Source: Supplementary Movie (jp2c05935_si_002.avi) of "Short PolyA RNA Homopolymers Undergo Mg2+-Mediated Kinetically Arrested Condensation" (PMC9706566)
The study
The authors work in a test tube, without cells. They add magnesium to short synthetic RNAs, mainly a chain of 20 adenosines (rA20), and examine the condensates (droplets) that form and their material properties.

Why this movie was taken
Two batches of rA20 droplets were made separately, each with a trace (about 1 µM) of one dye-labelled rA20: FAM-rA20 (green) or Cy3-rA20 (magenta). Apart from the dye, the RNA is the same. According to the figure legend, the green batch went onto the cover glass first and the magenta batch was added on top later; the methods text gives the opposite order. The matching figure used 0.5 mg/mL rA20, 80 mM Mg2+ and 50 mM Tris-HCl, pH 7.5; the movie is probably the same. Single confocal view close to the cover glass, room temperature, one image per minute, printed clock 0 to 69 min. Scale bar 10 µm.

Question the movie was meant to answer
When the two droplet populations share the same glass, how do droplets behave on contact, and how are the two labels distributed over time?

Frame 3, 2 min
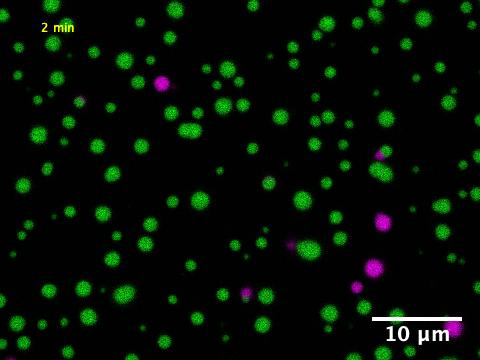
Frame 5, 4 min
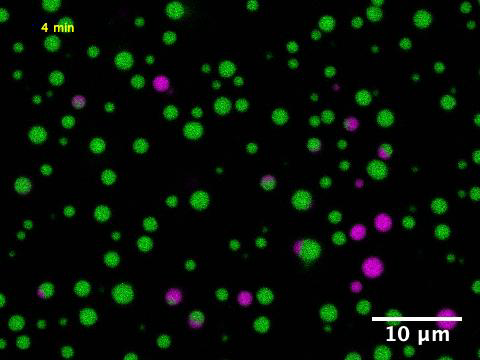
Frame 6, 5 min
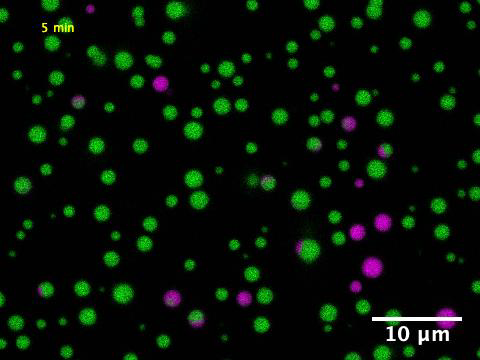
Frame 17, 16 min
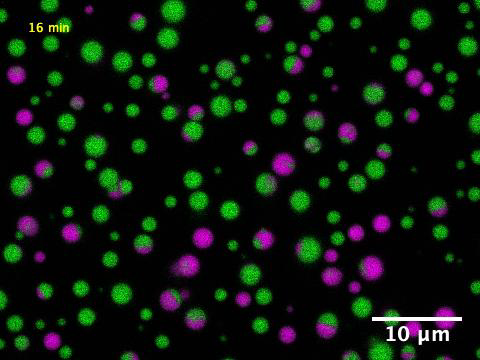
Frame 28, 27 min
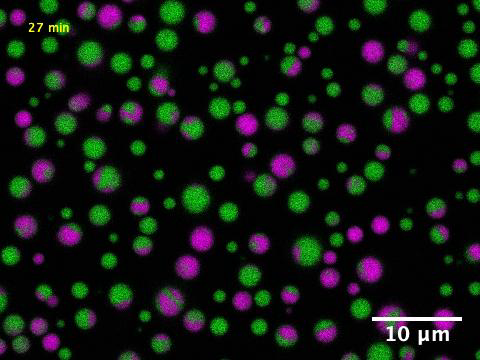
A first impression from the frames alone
Droplets fuse in minutes but their strands do not mix in an hour, which may need no more than a simple liquid with high surface tension. Seen: touching droplets round up in roughly 0.7 min per micrometre of width, while borders and a stripe about 0.6 µm wide persist for tens of minutes. Inference: the stripe limits diffusion to about 1e-5 µm²/s or less. With an assumed strand radius of about 2 nm, Stokes-Einstein then gives a viscosity of order 1e4 Pa s, and the rounding rate implies a surface tension of a few tenths of mN/m. That is close to kT divided by the strand size squared, so in a plain liquid of small molecules with this tension, fusion would outrun micrometre-scale mixing by thousands of times. Many coacervates reported elsewhere have much lower tension and mix sooner. The open question is whether rA20-Mg2+ has unusually high tension, or whether strands are caught by Mg2+ bridges and stacking and move more slowly than the viscosity predicts.

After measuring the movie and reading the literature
RNA droplets fuse in minutes but barely mix
Touching droplets of a short RNA round up into one sphere within minutes, yet their two colours stay in layers for up to most of an hour; a very thick liquid could do this, but the movie alone cannot prove it.

What would decide the question, viscosity and surface tension in the same sample, was not measured and cannot be obtained from this movie. What follows is what the pixels show and what they allow.

Two batches of the same 20-adenosine RNA, differing only in a trace dye, were put on one cover glass. Touching droplets become a single sphere, but the colours stay apart. Rounding behaves as capillary flow should: in 24 measurable fusions of 67 candidate contacts the relaxation time is 46 s per µm of final diameter, grows with size to the power 1.07 (0.75-1.37), and does not lengthen during the hour. In the fusions inspected by eye, layers bend and stretch into full-width bands, so the interior itself flows.

Mixing is far slower. The thin green stripe (one droplet) stays 0.5-0.6 µm wide for 47 minutes; a diffusion coefficient of 1e-5 µm²/s would have widened it to 0.82 µm. Of 11 two-colour borders, nine are sensitive enough to test. Six are clearly sharper than a smear at 1e-5, and three are not, two of which really widened. The stripe also loses contrast without widening, which I do not attribute mainly to diffusion but cannot exclude. The reader's ceiling of about 1e-5 therefore stands as a typical value; a tighter one does not.

Does this need more than a simple liquid? With Stokes-Einstein and a 2 nm strand radius, it requires a viscosity of at least about 1e4 Pa s and a tension of at least 0.1-0.25 mN/m. These are lower limits, a point the first reader blurred. Such values have been reported in other condensates, so a plain, extremely viscous liquid is allowed and is my preferred reading (about 60%). It is not demonstrated. Strands held back more than viscosity implies remain possible (about 30%), and the contrast is not clean, because sticker friction normally slows diffusion and raises viscosity together (inference; compare).

The source paper already reports the phenomenon: borders kept for up to 50 min, layered droplets at 70 min, and FRAP that barely recovers in 30 min. Its premixed control (Fig. S5) argues against immiscible dyes. It also mentions that similar chromatin behaviour was attributed to high viscosity and surface tension. What I did not find there or in my searches is the fusion rate against size, the diffusion ceiling and the consistency argument for rA20-Mg2+. These are standard analyses of a known effect, so novelty is modest.

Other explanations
(1) Strands held by long-lived Mg2+ bridges or stacking and diffusing more slowly than viscosity predicts (Stokes-Einstein failure, or yielding under capillary stress). For: authors call it kinetically arrested; FRAP rises only from about 0.33 to 0.39 in 30 min. Against: rounding scales as in a plain liquid and does not slow during the hour (24 fusions). The deciding test (tension and bead viscosity) cannot be run. About 30%.
(2) Rounding by surface transport or evaporation-condensation around a solid interior. For: labelled rims suggest surface deposition, though Fig. S5 makes the rim ambiguous. Against: size exponent 1.07 (0.75-1.37), not 3 or 4; interior layers deform. About 5%.
(3) Focus drift or out-of-focus overlap faking borders. Against: borders persist through focus cycles and the paper's section about 3 µm above the glass shows the same layers. About 2%.
(4) Immiscibility of the two labels. Against: premixed droplets keep both dyes throughout the interior at t = 40 in Fig. S5, and FAM-only FRAP is also slow. About 3%.

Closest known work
NEAREST OPENED: PMC9706566, the source: same droplets, fusion without mixing, slow FRAP, and high viscosity plus high surface tension mentioned as another group's explanation for chromatin. Left as new: fusion time against size (46 s/µm), a diffusion ceiling near 1e-5 µm²/s, and the check that the two fit a plain viscous liquid.
PMC8514506 (opened): measures viscosity, tension (57-106 µN/m) and fusion on the same condensates; viscocapillary model off by up to about twofold; no unmixed fusion in the passages read.
PMC12289542 (opened): table of condensate properties; no rA20-Mg2+ entry.
PMC12167954 (opened): Rouse-type relations tie viscosity to diffusion in coacervates.
PMC10044877 (opened): DNA droplets whose inverse capillary velocity varies 28-fold while diffusion hardly does.
PMC11788481 (opened): simulations where slow sticker exchange blocks fusion itself, unlike here.
PMC13599634 (opened): chromatin condensates, incomplete mixing after sequential addition.
PMC10667521 (abstract only): Whi3 condensates with dynamically arrested RNA.
Gibson et al., chromatin droplets (not accessible; known only through the source paper): slow mixing, complete by 25 min.

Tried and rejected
Tighter limit of 5e-6 µm²/s: withdrawn, because 3 of 9 testable borders do not even pass 1e-5.
Loss of stripe contrast as diffusion: not favoured because width does not grow and plateaus of two-colour droplets also lose amplitude, but not excluded.
Automated border fits on 29 droplets: unreliable.
FRAP-based D: 1.5e-6 to 1.4e-5 µm²/s depending on assumed bleach width; agrees, does not tighten.
Surface-transport rounding: disfavoured by size exponent and internal flow.
Green rim as proof of label exchange: not claimed, since premixed droplets show a rim too.
Two poor tau fits: removing them changes nothing.

